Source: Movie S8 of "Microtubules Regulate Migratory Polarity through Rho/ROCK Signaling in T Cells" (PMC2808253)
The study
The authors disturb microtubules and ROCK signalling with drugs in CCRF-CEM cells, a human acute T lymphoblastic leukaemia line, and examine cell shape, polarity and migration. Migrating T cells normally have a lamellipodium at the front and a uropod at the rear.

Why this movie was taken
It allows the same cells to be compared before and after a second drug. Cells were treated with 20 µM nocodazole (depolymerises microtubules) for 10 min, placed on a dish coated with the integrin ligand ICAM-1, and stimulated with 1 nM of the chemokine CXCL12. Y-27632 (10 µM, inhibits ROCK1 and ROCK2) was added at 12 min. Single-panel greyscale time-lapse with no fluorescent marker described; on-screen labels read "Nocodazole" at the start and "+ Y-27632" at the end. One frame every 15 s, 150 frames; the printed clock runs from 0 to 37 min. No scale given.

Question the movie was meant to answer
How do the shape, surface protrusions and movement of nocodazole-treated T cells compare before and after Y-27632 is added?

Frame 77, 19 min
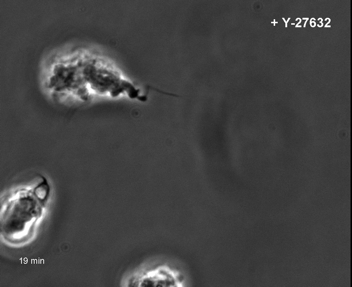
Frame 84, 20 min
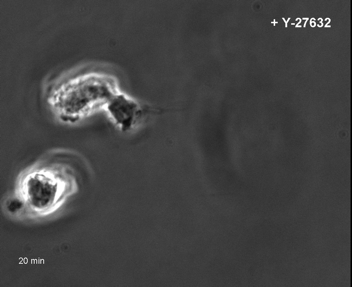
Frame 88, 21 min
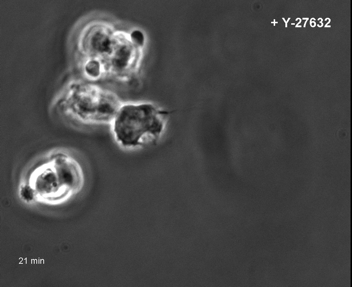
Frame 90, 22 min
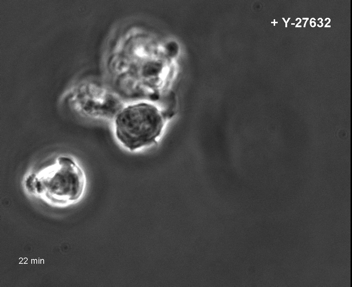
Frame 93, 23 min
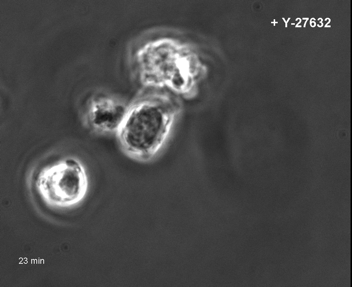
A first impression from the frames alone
The cell reverses by turning its anchored tail into its new front and pouring its body through it. Seen: at 19 min a beaded tail ends on a thin fibre. By 20 min the tail beads are replaced by a dense lobe at the same place, which throws out folded sheets at 21 min and enlarges while the old body shrinks behind a neck. By 22-23 min the former tail side holds the main body, and the front-rear axis then stays roughly the same to the end. Known: T cell tails are normally contractile and poor in protrusion. Inference: the tether may be a persistent LFA-1 adhesion that seeds actin growth once ROCK is inhibited, so a failed rear release becomes a front. Flow in the same direction is a serious alternative. One cell, one event.

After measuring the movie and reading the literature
T cell's tethered tail becomes its new front
A drug-treated T cell reversed by growing its tethered tail into a new body, and a similar but less complete takeover at a tethered end occurred once in the same cell before the second drug was added.

What could not be tested comes first. No adhesion or actin marker exists, flow was not removed, and I did not count all new fronts against all fibres. Cause is therefore untested.

What is seen is clear. A migrating T cell normally drags an adhesive, contractile rear. In this cell, in nocodazole plus Y-27632, a beaded tail on a thin fibre (frames 75-78) becomes a dark lobe at the fibre base (81-84), throws out folded sheets (85-87), and takes over the cell. The tail-side share of area rises from 0.10 at frame 79 to 0.53 at 88 and 0.83 at 100 (hand-placed neck). The cell had moved left and afterwards moves right. The stage is still. This is one event in one cell.

The same cell shows a relative under nocodazole alone. A dark foot forms on an upper-left fibre at frames 18-19 and holds 0.62 of the area by 28, well before the Y-27632 label (on screen at 47). So takeover by a tethered lobe occurred once without ROCK inhibition. It is a weaker case: it stalls near 0.6, and that end had been blebbing, so it was not a clear tail.

Flow is a serious rival. Loose cells move mainly rightward, as the flagged reversal does. The earlier event goes left while one tracer goes right, so flow does not explain both, but it may set the direction of the flagged one.

Does the tether choose the site? Weakly supported. Both lobes begin at a fibre base, but in each event another fibre or fibre group did nothing, and the tether looks slack at frames 76-77.

Of five other movies, one has a similar event: an S11 cell pours into its trailing knob, no fibre resolved. S9 is ambiguous; the S12 tail stays a tail; S10 and S1 show none in sampled frames.

The paper says S8 regains a stable uropod and moves persistently in one direction and prints only its first 11 minutes. It reports attached tails that mostly retract, but in the passages read not a tail becoming a front. The nearest paper opened, PMC8595366, shows ROCK and myosin II restraining rear-to-front reversal in neutrophil-like cells. What is left is a spontaneous T-cell example starting at a tethered tail: a new case of a known kind. Scoring reversal sites against fibres without flow, with and without Y-27632, would decide it.

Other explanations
(a) Flow/drift. For: loose cells move mainly rightward (f22-23 +94 px in x; f67-69 +73 to +96 px per frame; f76-80 about +45), the direction of event 2 and of the cell's later travel. Against: event 1 shifts leftward while a tracer at f22-24 goes right (one tracer); the cell also moved left at f71-80. Flow was not removed, so it can still set the direction of event 2. About 0.2 as main cause of event 2.
(b) First reader's version, ROCK inhibition lets a failed rear release seed a front. For: the only full tail conversion on a fibre comes after Y-27632, with sheets rather than blebs; the S11 event is also in Y-27632; Y-27632 makes neutrophil rears more reversible. Against: the tethered-lobe takeover before Y-27632. About 0.2.
(c) Chance position of a new protrusion, or bleb-driven lobe exchange in event 1. For: fibres on several sides, two events, many idle fibres, blebbing of that end at f3-10. About 0.3; overlaps the best account.
(d) Neighbour pushing or fusing. Against: the lobe grows from f81, before the neighbour arrives at f86-87. <0.03.
(e) Stage, splice or focus artefact. Against: fixed mark still; the body does defocus. <0.03.

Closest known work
PMC8595366 (opened by keyword), nearest: optogenetic reversal of HL60 neutrophil-like cells; RhoA/ROCK/myosin II makes the rear refractory; Y-27632 raises the percentage reversing; nocodazole makes more cells unresponsive while the reversing fraction is comparable to control. Same: rear becomes front, ROCK a brake. Differs, and what is left as new: a spontaneous switch in a T-cell line on ICAM-1, starting at a tethered tail, one event.
PMC7265309 (opening of abstract only): local microtubule loss in dendritic-cell protrusions triggers RhoA-controlled contractility and retraction; there the protrusion retracts, here it takes over.
PMC2928276 (opening only): TCR-activated T cells with multiple lamellipodia and no uropod; no tail-to-front switch in what I read.
PMC2808253 (source, read in part): above.
Recalled lead, not found by search: older work on periodic cortical oscillation in lymphoblasts without microtubules, which could make body transfer through a neck already known.

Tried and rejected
Drift/splice check. Flow as sole cause of both events: rejected with one tracer at event 1; still open for event 2. ROCK inhibition as a strict requirement for lobe takeover: counted against by 1 event, not excluded for a true tail. S9 as a clean repeat: rejected, its upper fibres stay on the side the cell leaves. S12: the tail stays a tail. In S11 other tails retract. Searches for the lymphoblast oscillation paper returned nothing relevant. S8 masks merge touching cells, so f87-93 were clipped and f94 discarded. Not done: scoring all cells in S1, S10, S11; opening S2-S7.

